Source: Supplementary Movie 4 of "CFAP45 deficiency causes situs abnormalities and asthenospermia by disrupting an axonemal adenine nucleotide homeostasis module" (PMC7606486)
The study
The authors study CFAP45, a protein of motile cilia and sperm flagella, using patient samples, CRISPR/Cas9 mice lacking Cfap45 exon 3, and other models.

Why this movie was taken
It shows cilia at the node (left-right organizer) of a living Cfap45-/- embryo; a companion movie shows a Cfap45+/- embryo. The node region was cut out, its cavity filled with phenol red-free DMEM plus 10% serum, and viewed with an upright light microscope (100x objective) and a high-speed camera at 100 frames per second for 2 s. Images were processed in ImageJ. No fluorescent marker is described, so the grey levels are not a reporter signal. The printed clock runs from 0.00 to 2.00 s, about 0.01 s per frame. A white-framed box at lower right appears to be an enlarged view of part of the field; its exact source region is not stated. No scale bar is visible in the frames seen.

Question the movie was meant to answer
How do the nodal cilia of a Cfap45-/- embryo move, if at all, and in what pattern and at what speed?

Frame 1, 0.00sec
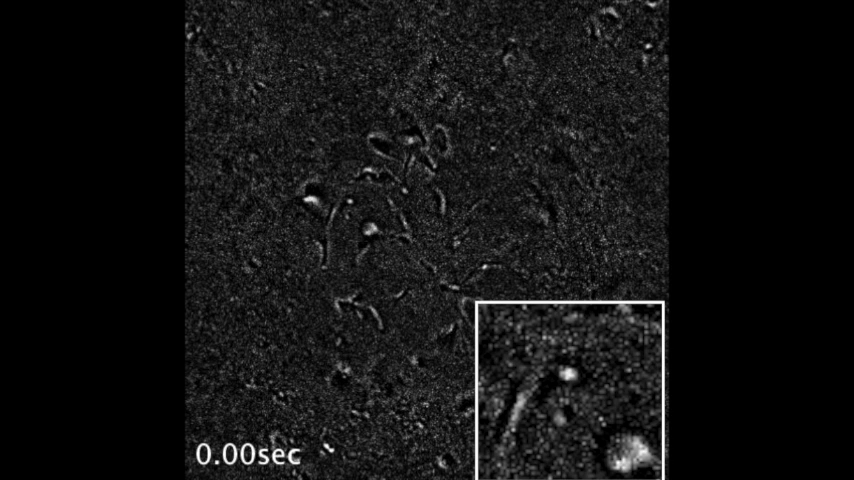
This is the node of a Cfap45-/- mouse embryo, a shallow pit whose central cells typically each carry one motile cilium. In normal mouse nodes, dynein motors slide the doublet microtubules of a mostly 9+0 axoneme, so the cilium whirls clockwise, viewed from its tip, at roughly 10 turns per second. Because the cilium tilts toward the posterior, its sweep away from the cell surface moves fluid better than its return near the surface. The resulting leftward flow is sensed by cilia of cells at the node's edge and starts left-sided gene expression. CFAP45 is known from other work to sit inside the doublets, so the recording tests whether cilia still rotate without it, in what path and how fast.

At time zero the mutant cells have evidently built cilia: slender, curved rods cluster in the middle of the field, as expected for cilia lying at different angles. The enlarged area appears to show one curved rod beside a compact spot, which could be a cilium seen end-on or a particle. The flat, dark background suggests that static structure was subtracted, which would favour moving objects, but that is a guess. One frame cannot show whether any cilium is beating; 100 frames per second should resolve a normal turn in about ten frames.

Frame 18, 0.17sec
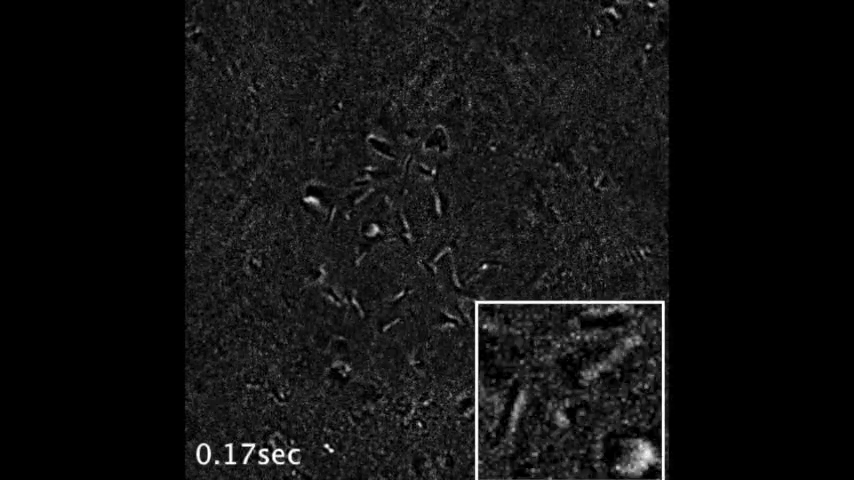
Cilia without CFAP45 are moving, so dyneins are probably still sliding doublets along these axonemes. In the enlarged area, the compact spot proves to be the steep, near end-on part of a cilium: a dark shaft, probably out of focus, swings round it until 0.02 s, then a short rod leans over and pivots on a nearly fixed base, its tip sweeping clockwise as displayed while its projected length grows as it tilts toward the cell surface. A cilium lower in the cluster swings the same way. One right of the cluster's centre does the opposite, turning counterclockwise through about 100° between 0.03 and 0.12 s, so handedness is not uniform even if the node is viewed from the tips.

The tracked cilium turns only about 100° between 0.03 and 0.17 s. That pace would give roughly two turns per second, well below the usual ten, but no full turn is seen, and one arc may be slower than another. The neighbouring rod barely shifts, and several others look still, so motility appears uneven. Persisting stationary objects weaken my guess that static structure was subtracted.

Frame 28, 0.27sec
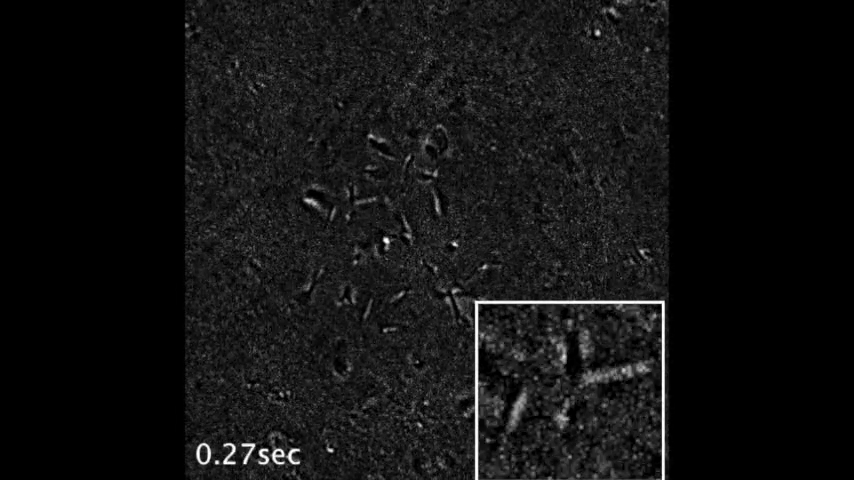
The mutant cilia keep turning slowly, and the pace varies along the path. The tracked cilium swings its tip clockwise as displayed through only about 25° in 0.10 s, against roughly 100° in the preceding 0.14 s, so my two-turns-per-second figure probably does not hold for the whole cycle. It stays long in projection, so it is probably leaning close to the cell surface, where drag slows normal cilia too. Still, no full turn in about a quarter of a second is far below the usual ten per second.

Another cilium just above it sweeps faster, nearly a quarter turn, apparently clockwise, and a rod lower in the cluster pivots about 50° the same way. Farther right, one cilium shortens to a bright spot, probably by rising toward end-on, while a nearby rod seems to swing counterclockwise, though overlap may mislead. Several rods remain still. Dyneins therefore seem active but unevenly effective; slow sliding and poor coordination could each explain this.

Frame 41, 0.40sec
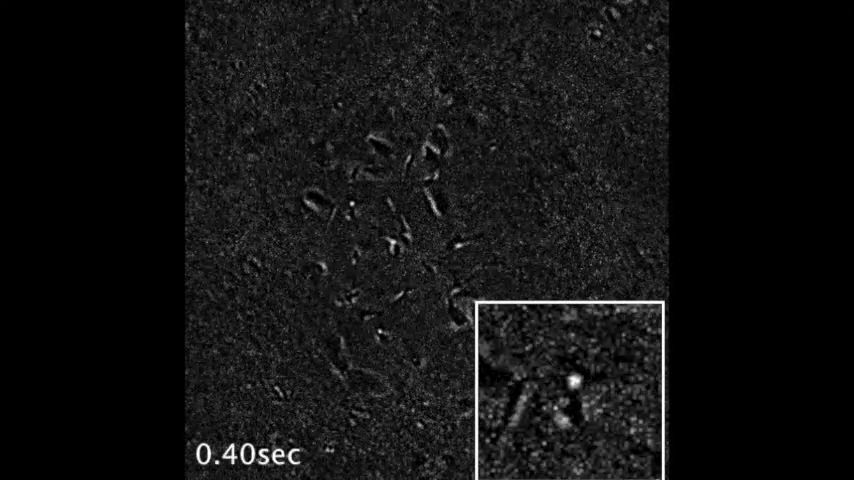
The tracked cilium is most of the way through its first full turn, whirling around a tilted cone rather than flapping: one side of its path lies close to the cell surface, the other stands steeper. It keeps sweeping clockwise as displayed, about 30° from 0.27 to 0.31 s while still long, then its in-focus part shortens abruptly by 0.34 s to a compact spot. The spot is not the whole cilium: a dark streak continues from it, probably the distal shaft leaving the focal plane, and goes on turning clockwise by roughly 30° between 0.36 and 0.40 s. About 305° in 0.40 s gives 2.1 turns per second, close to my first estimate.

A cilium lower in the cluster also pivots clockwise and shortens to a spot. The one to the right tips over from end-on into a rod on the far side of its base from its lean at 0.2 s, as expected if it is still turning counterclockwise. Tilted rotation therefore seems to persist without CFAP45, but slowly, which would probably weaken the flow. The rod beside the tracked cilium still hardly moves, so activity remains uneven; slow sliding and delayed switching between doublets both still fit.

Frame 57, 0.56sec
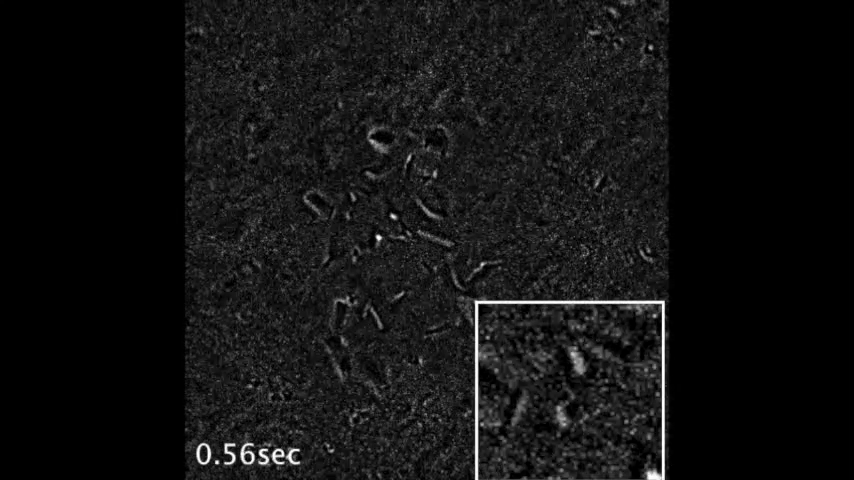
The tracked cilium finishes its first turn and begins a second, so rotation without CFAP45 is repetitive, not a single sweep. Its steep side is no pause: the dark, out-of-focus shaft swings about 120° clockwise as displayed between about 0.41 and 0.48 s, near 5 turns per second, and the bright rod then appears along its heading. A tilted cone exaggerates the angle swept on this side, so the cilium may not truly speed up that much, but in normal nodes this steep passage, away from the drag of the cell surface, is the half that moves fluid. The cilium instead lingers just after leaning over, from 0.48 to 0.53 s, then pivots 35 to 40° by 0.56 s. Lean to lean takes about 0.45 s, or 2.2 turns per second.

A cilium right of the cluster's centre completes a turn in about the same time but counterclockwise, passing from one side of its base over the top to the other by 0.52 s. A cone that keeps its tilt but loses its handedness in one cell suggests the choice of direction is less secure here, though one turn is little evidence. Cilia in the middle of the cluster shorten to spots, and the rod beside the tracked cilium stays nearly still, so phase and activity still vary.

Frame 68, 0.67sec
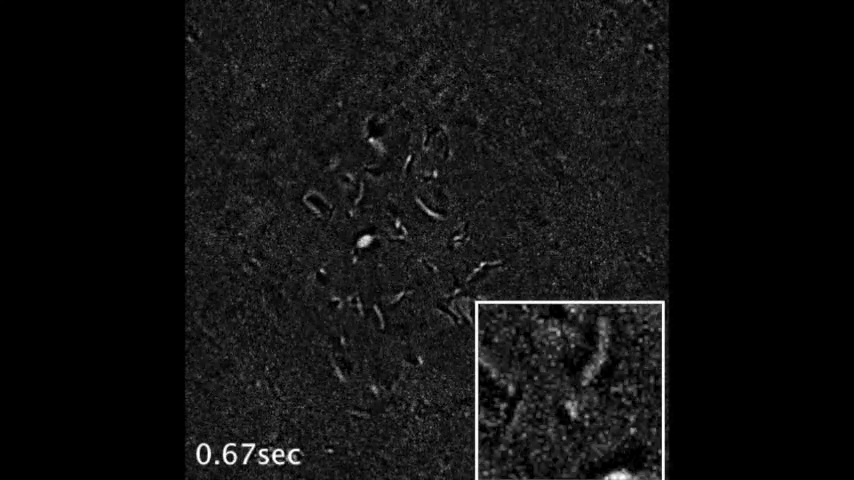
The tracked cilium advances through its second turn by first leaning farther over, then sweeping. From 0.56 to 0.60 s it roughly doubles in projected length with little change of direction; from 0.60 to 0.67 s it pivots about 30° clockwise as displayed. That local pace, about 1.2 turns per second, is far below normal.

During the sweep the shaft bows toward the direction of travel, clearest at 0.65 s, with the tip trailing. Dyneins therefore probably drive the bend from nearer the base while fluid drag holds back the distal part, arguing against a passively pushed rod, although a tilted curve can look exaggerated in projection. The spot near its base shifts a little and begins to brighten at 0.64 to 0.67 s with no shaft across it, so it may be another, slow cilium.

Right of the cluster's centre, the cilium that had turned counterclockwise reverses: it swings clockwise from about 0.57 s and shortens by 0.62 s as it passes through upright. Reversal without stopping for long suggests that the order of dynein activity around its doublets is not firmly fixed. Several neighbouring rods remain still.

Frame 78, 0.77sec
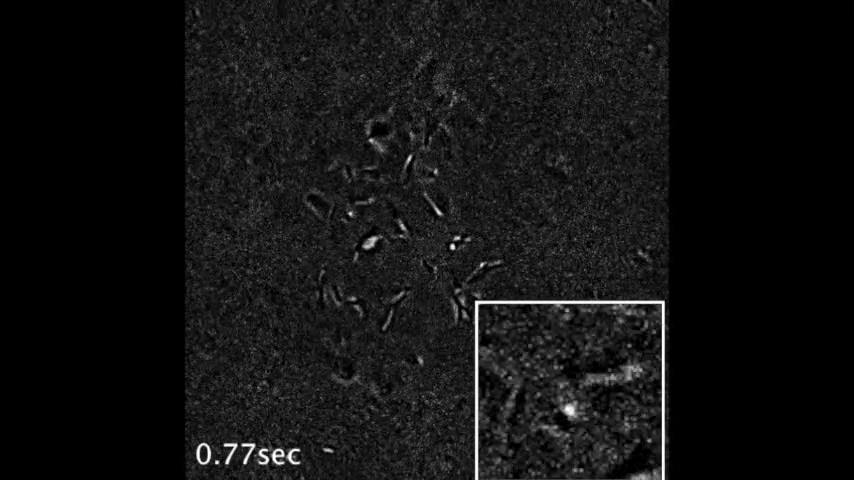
The cilium without CFAP45 continues the low part of its second turn, at a pace that is uneven but well below normal. The tracked cilium sweeps another 60° or so clockwise as displayed around a fixed base, about 1.7 turns per second on average. Most of that, roughly 40°, comes between 0.70 and 0.74 s, so even the fastest stretch of this low arc stays below the usual ten.

The shaft keeps its tip trailing during this faster stretch and is nearly straight by 0.77 s. A bend that relaxes as the sweep slows fits distal drag on a dynein-driven shaft, though a change in bending force or in tilt would look similar.

Lower in the cluster, one cilium pivots about 45° clockwise, while one at the left edge of the group changes from a spot to a rod, probably leaning over. The curved rod right of the centre turns only slightly and straightens. Others barely move, so the mutation leaves rotation in active cilia, mostly in one direction, but activity still varies between cells.

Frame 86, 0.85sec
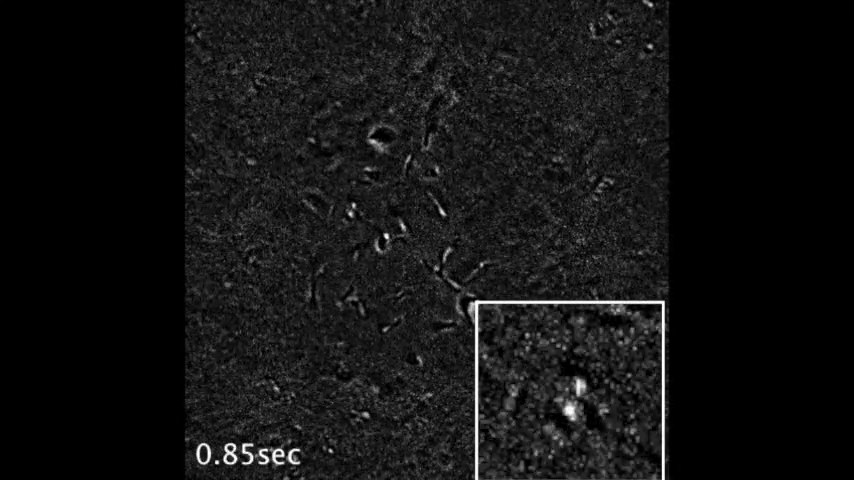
The tracked cilium is finishing the low part of its second turn and rising toward upright, repeating the order of the first turn. It sweeps about 40° clockwise as displayed from 0.77 to 0.81 s while still long, then shortens sharply by 0.82 s and is nearly a spot at 0.84 to 0.85 s, with a dark streak running on from it, probably its out-of-focus distal shaft. This lift comes roughly 0.48 s after the first one, about two turns per second, so the rhythm is slow but fairly repeatable. Such a path suggests that dynein activity still passes around the doublets in order, with the steps probably slowed. The bright spot beside its base holds the position it took near 0.65 s; it is a separate structure, perhaps a slow, nearly upright cilium.

Right of the cluster's centre, another cilium does the opposite, leaning from a spot into a curved rod by 0.84 s. A cilium lower in the cluster shortens in projection, while several neighbouring rods barely move. Phases therefore remain independent, and activity uneven.

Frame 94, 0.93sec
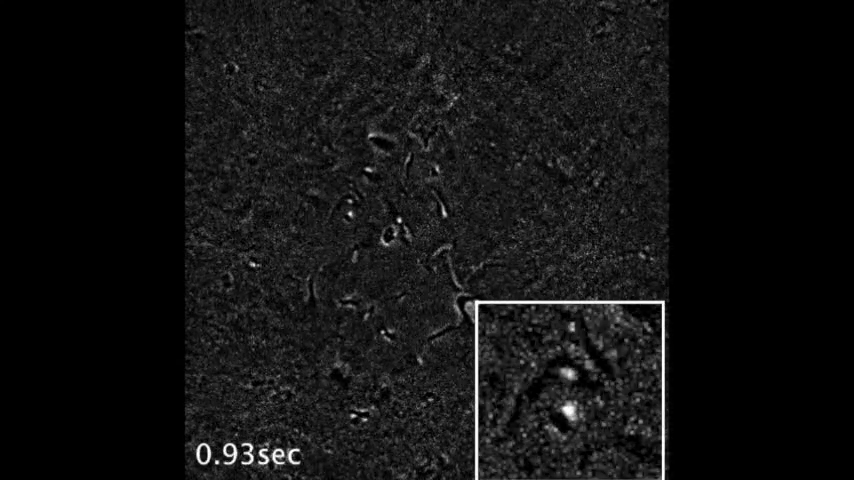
The tracked cilium without CFAP45 turns through the steep side of its cone. Its bright base stays compact, but a dark streak attached to it, probably the out-of-focus shaft, swings clockwise as displayed by about 80° between 0.85 and 0.93 s, near 3 turns per second. The spot below it is briefly broken up at 0.88 to 0.89 s as the shaft passes over it, then recovers in the same place. A second dark streak on the other side, clear by 0.92 to 0.93 s, pivots about its own base above; it is the neighbour's shaft, also turning clockwise.

Lower in the cluster, one short cilium pivots about 60° clockwise in 0.08 s, a local pace near two turns per second. Slow rotation is therefore not peculiar to the tracked cilium. Right of centre, a curved cilium bends into a hook with its end swung across, while the lower rod near it lengthens, probably leaning toward the surface. Several neighbours remain still. Dyneins thus still bend some axonemes, probably with slow sliding or slow switching.

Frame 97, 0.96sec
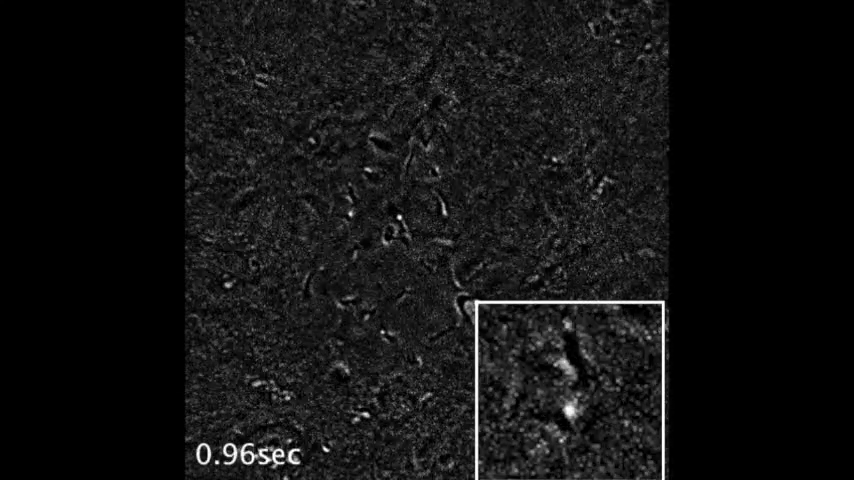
The tracked cilium starts its third turn, so rotation without CFAP45 holds a fairly steady, slow rhythm. Its dark, out-of-focus shaft swings about 70° clockwise as displayed from 0.93 to 0.96 s, and a short bright rod stretches out of the spot along that heading. That is briefly near 6 turns per second, although steep projection makes so short a shaft seem to turn faster than it does. The leans now begin at roughly 0.03, 0.48 and 0.94 s, giving about 2.2 turns per second overall, so most of each turn must be spent on the slow, low side. Two similar intervals suggest that dynein activity passes around the axoneme in a regular, if delayed, sequence.

The dark streak crossing near the rod is the neighbour's shaft, which also sweeps clockwise about its own base.

Right of centre, the hooked cilium straightens into a short rod while the one below it shortens, perhaps rising. Most other cilia hardly change in 0.03 s, too brief to judge whether slow ones are immotile.

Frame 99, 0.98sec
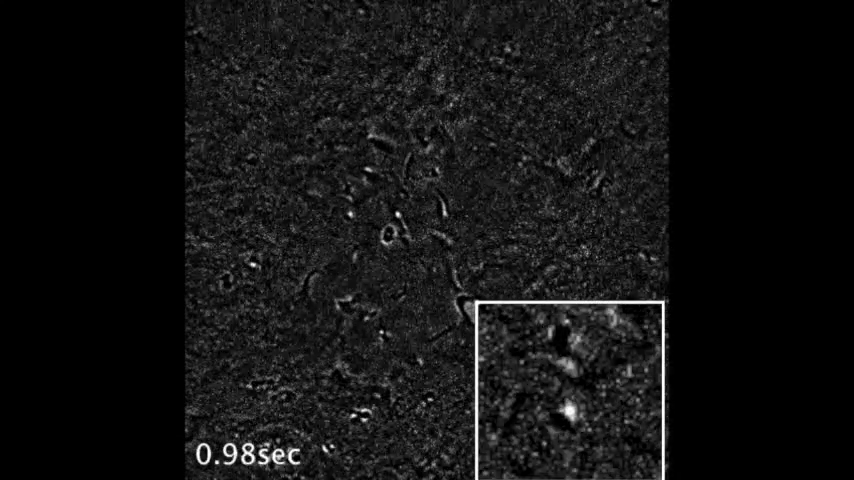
The mutant cilia advance only slightly in 0.02 s, as expected at roughly two turns per second; a normal cilium would cover about a fifth of a turn. Right of the cluster's centre, the cilium that had straightened into a short rod lengthens and pivots about 20° clockwise as displayed, probably leaning over as dyneins carry it around. Its local pace, near three turns per second, is rough over so small an angle.

The tracked cilium lingers in its early lean, as it did just after leaning over in the second turn: it lengthens by 0.97 s, then its far part dims, perhaps leaving focus, and its angle even flattens slightly. A quick passage through upright followed by a hold could reflect the shaft meeting drag as it nears the cell surface, or a delay before the next dyneins take over. The neighbour's dark shaft meanwhile keeps turning clockwise. Several other cilia look unchanged, which says little over so short an interval.

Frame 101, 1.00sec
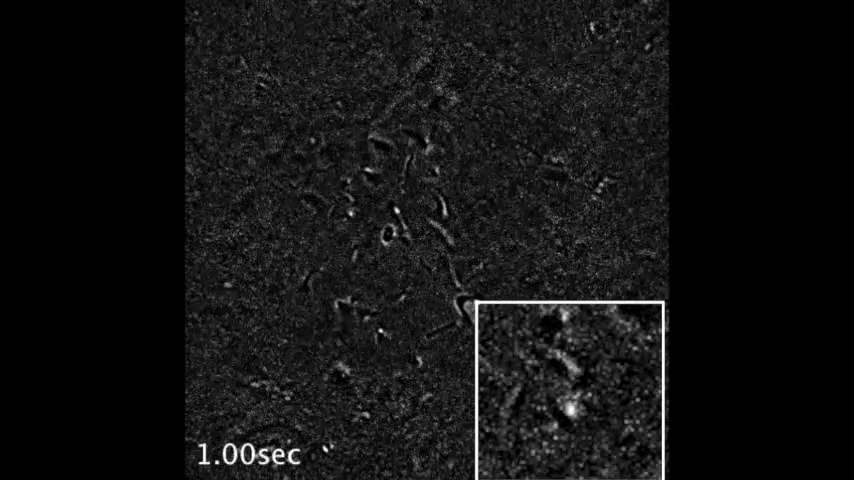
The tracked cilium without CFAP45 resumes its clockwise sweep early in its third turn. Between 0.98 and 1.00 s it lengthens from a stubby shape into a straight rod and its free end swings roughly 15 to 20°, so the flattening I noted before was probably a brief unevenness or a dim, out-of-focus tip. The local pace, near 2 to 3 turns per second, is rough over so small an angle but fits the slow rhythm seen so far.

The neighbour's dark shaft beside it shortens as it turns, at a different phase from the tracked cilium although their bases are close. Fluid coupling is therefore not holding these two in step.

Right of the cluster's centre, the other leaning cilium lengthens and pivots another 10 to 15° clockwise, while one at the top of the cluster stretches from a compact spot into a curved rod, probably tipping over. Dyneins thus appear to drive slow rotation in several cells, each at its own phase.

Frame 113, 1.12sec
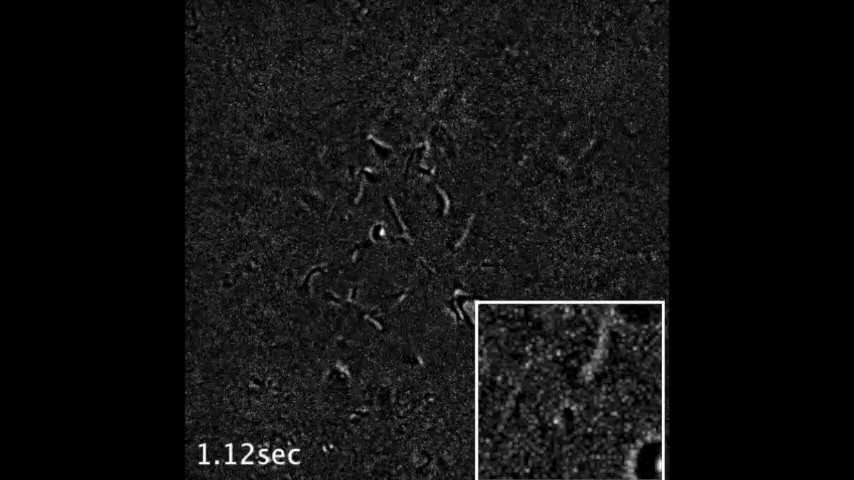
Tilted rotation goes on in the third turn, and the tracked cilium without CFAP45 now enters the low part of its cone. Its projected length grows by more than half as its free end swings about 70 to 80° clockwise as displayed in 0.12 s, averaging 1.6 to 1.9 turns per second. The sweep is uneven, with little change until 1.02 s, then a quick step by 1.04 s. The shaft bows toward its direction of travel around 1.06 to 1.10 s and straightens by 1.12 s, as in the second turn, which again fits basal drive by dyneins against distal drag.

Right of the cluster's centre, another cilium sweeps about 75° clockwise almost in step with it; with such separated cilia, this is probably chance similarity in phase. A lower cilium beside the enlarged area also pivots clockwise. The spot below the tracked cilium dims and shifts back, between about 1.03 and 1.10 s, to the place it held before 0.65 s, which fits a slow, nearly upright cilium changing tilt. A rounded body re-enters the edge of the enlarged area, as it had been there at 0.0 to 0.2 s and again at about 0.55 to 0.8 s; it is swinging back and forth with some neighbouring structure rather than drifting on a current.

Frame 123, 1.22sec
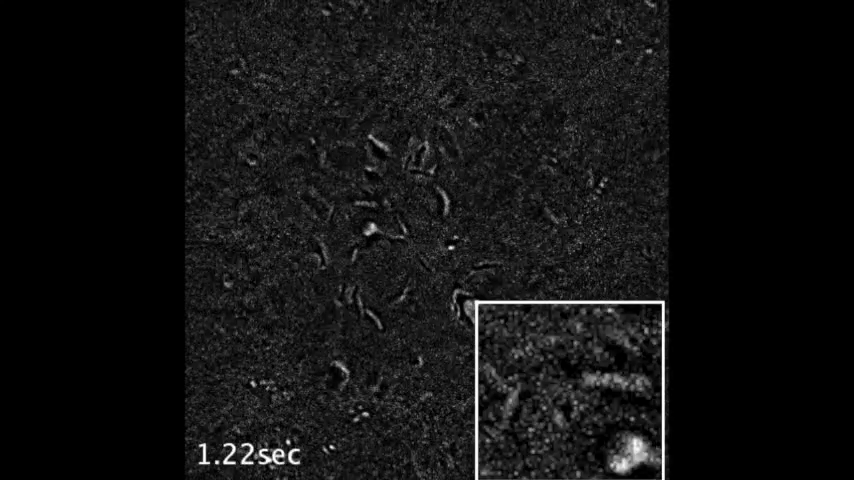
The tracked cilium sweeps through the low part of its third turn, and its slow rotation shows no sign of stalling. Its free end swings about 75° clockwise as displayed in 0.10 s around a fixed base, roughly 2 turns per second. Progress is uneven: a quick step by 1.14 s, little change between 1.15 and 1.17 s, then a faster stretch to 1.22 s. It is still long 0.28 s after leaning over, consistent with the previous turns, in which it lifted after about 0.3 s.

Right of the cluster's centre, the cilium that had swept in near step with it collapses from a long rod to a bright spot between 1.15 and 1.20 s, probably rising toward end-on. That early lift supports chance similarity in phase rather than coupling. A curved cilium at the cluster's left edge also swings clockwise, while several rods hardly move. Dyneins thus seem to set each active cilium's rhythm independently, with other cilia weak or inactive.

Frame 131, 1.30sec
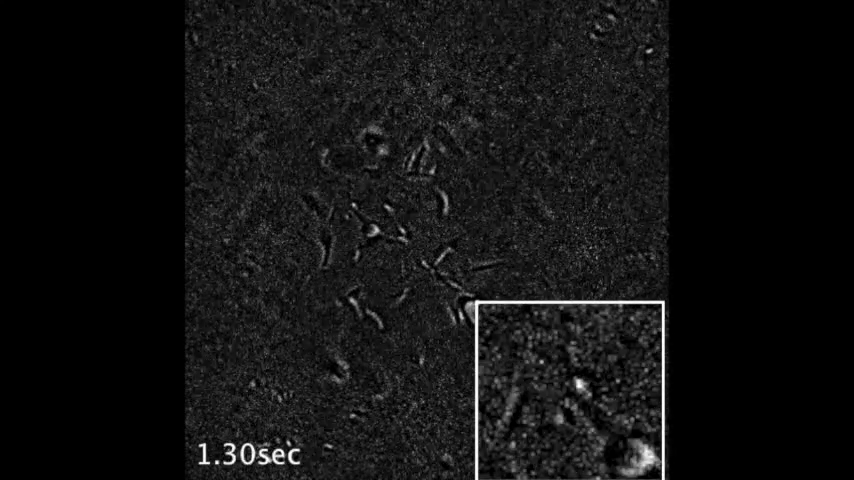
The tracked cilium without CFAP45 finishes the low part of its third turn and tips back toward upright. It first sweeps about 35° clockwise as displayed by 1.26 s while still long, then shortens from 1.27 s while turning a little more, and is nearly a spot by 1.30 s. As it shortens, its distal part first fades and a dark streak then continues in line with the shaft, so the tip is probably rising out of focus. Lifts at about 0.34, 0.82 and 1.28 s give roughly 2.1 turns per second, matching the leans. Dyneins therefore probably work through a repeatable sequence, but slowly.

Right of the cluster's centre, the cilium that had risen to a spot leans out again by 1.25 s, after only a brief upright phase. Its short rod appears to turn counterclockwise, so its handedness is uncertain here. Near the top, another rod shrinks to a ringed spot, probably rising. The curved rod right of the top group and two lower rods barely move, so activity remains uneven.

